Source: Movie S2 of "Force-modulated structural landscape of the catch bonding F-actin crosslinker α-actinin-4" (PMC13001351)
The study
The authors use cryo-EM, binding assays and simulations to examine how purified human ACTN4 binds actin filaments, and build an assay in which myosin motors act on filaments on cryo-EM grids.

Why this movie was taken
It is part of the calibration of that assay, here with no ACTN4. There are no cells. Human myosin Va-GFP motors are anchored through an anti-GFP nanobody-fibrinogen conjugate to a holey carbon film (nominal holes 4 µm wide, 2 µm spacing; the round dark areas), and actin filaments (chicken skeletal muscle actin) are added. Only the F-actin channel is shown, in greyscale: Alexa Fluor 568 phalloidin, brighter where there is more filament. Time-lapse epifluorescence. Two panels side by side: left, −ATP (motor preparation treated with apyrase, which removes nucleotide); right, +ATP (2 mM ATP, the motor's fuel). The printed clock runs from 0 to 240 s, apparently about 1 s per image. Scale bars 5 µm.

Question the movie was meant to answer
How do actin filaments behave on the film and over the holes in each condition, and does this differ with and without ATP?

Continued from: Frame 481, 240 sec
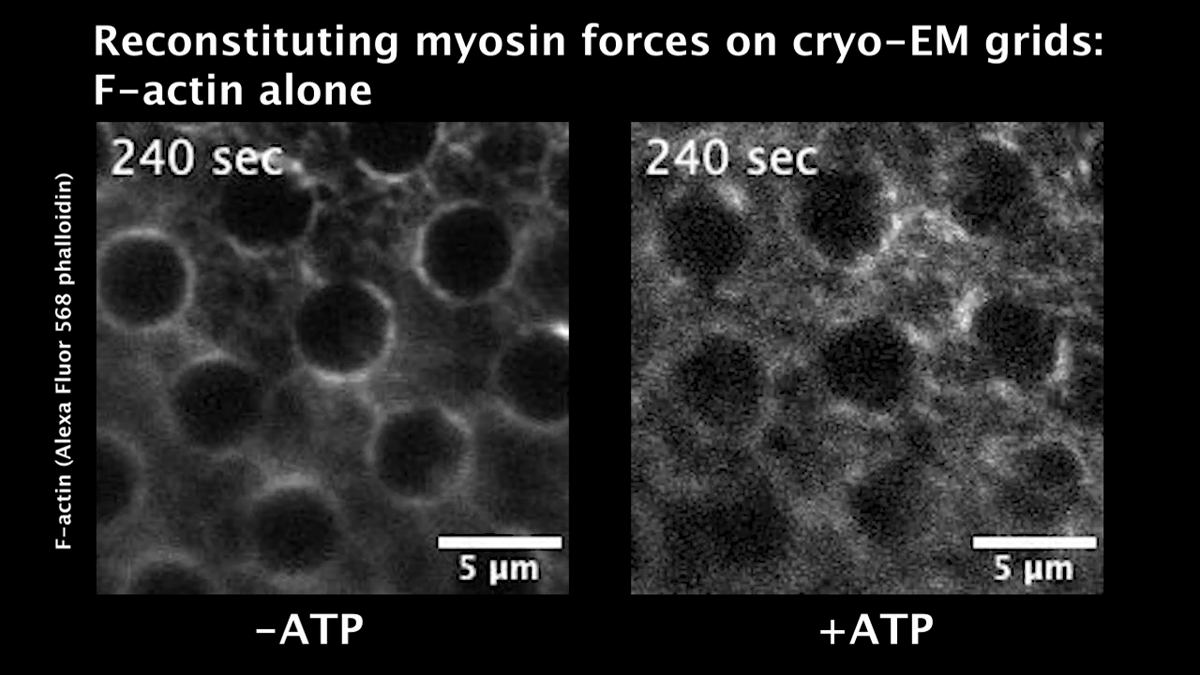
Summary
Myosin Va motors fixed to the carbon film capture actin filaments, and ATP determines whether that capture lasts. Without nucleotide, the heads should lock onto actin in rigor. Accordingly, the mesh and strong rims present at 0 s keep their arrangement to 240 s, although focus loss and bleaching remove much fine detail, most in the lower field. A short segment inside one opening swings about its rim attachment from second to second, as expected for a filament gripped at one end. With 2 mM ATP, heads can release, rebind and stroke, and the actin pattern on the film loses half its correlation in about 8 s. Actin collects along edges, lengthens into arcs and strands (72 s) and then disperses, but turnover is uneven: one edge stays lined from about 64 to 143 s. Twice the brightest rim actin shifts around a hole at about 0.4 µm/s (90-97 and 103-109 s), near the known speed of myosin V (PMC7211485). Actin runs onto the film near 80 and 176 s. Filament gliding is the likely cause, as reported for myosin V on cryo-EM grids (PMC13233326), although individual filaments cannot be followed and local patterns mostly fade and reform in place. No collective contraction appears.

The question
The movie answers most of this. On the film and at hole edges the difference is clear: without ATP, the same rims and in-focus mesh recur throughout, whereas with ATP the bright arcs are largely rearranged within tens of seconds, apart from a few long-held edges. Over the holes there is also a difference. Without ATP, the openings keep nearly constant outlines. With ATP, strands repeatedly enter or cross them (for example 0-1, 20-21, 38-50, 56-57, 116-120, 168 and 210-211 s), most for a few seconds, and actin hides about half of one opening near 108 s. The longest span, about 12 s, is bowed or broken at 42-45 s before it straightens. Gliding of single filaments, force and tension are not measured directly. Each condition is represented by one field, with a noisier +ATP image and focus changes. The companion movie with ACTN4 and ATP shows more strongly bundled actin but also no collapse of the whole field, so the lack of contraction here cannot be assigned to the missing crosslinker alone.

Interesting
First, with ATP, some edge sites are held or refilled far longer than free gliding allows. The central hole's left edge is lined at about 64-143, 157-190 and 211-229 s, and at most of the holes examined the edge pattern of the first half of the movie partly recurs in the second. Dense motors or local edge shape could favour capture there. Confidence is moderate, since one upper hole shows no such memory and slight errors in hole outline could add to it. Mapping myosin-GFP and comparing many holes with simulated random capture would test this.

Second, rigor actin forms nearly continuous rims, which become patchy with ATP. Rigor heads may hold filaments bent around edges, or many short filaments may line them. The contrast is clear but its cause is uncertain. Sparse labelling, cryo-electron tomography and adding ATP to the same field would help.

Third, with ATP, actin forms strands about 5-7 µm long without a crosslinker (28, 109, 176 s), some running tangentially off rims. Gliding, filament stiffness and crowding could align them, and myosin V alone can form bundles when given ATP (PMC7588232). Confidence is moderate. Two-colour sparse filaments with polarity marks, at varied actin density, could separate gliding alignment from fresh capture.

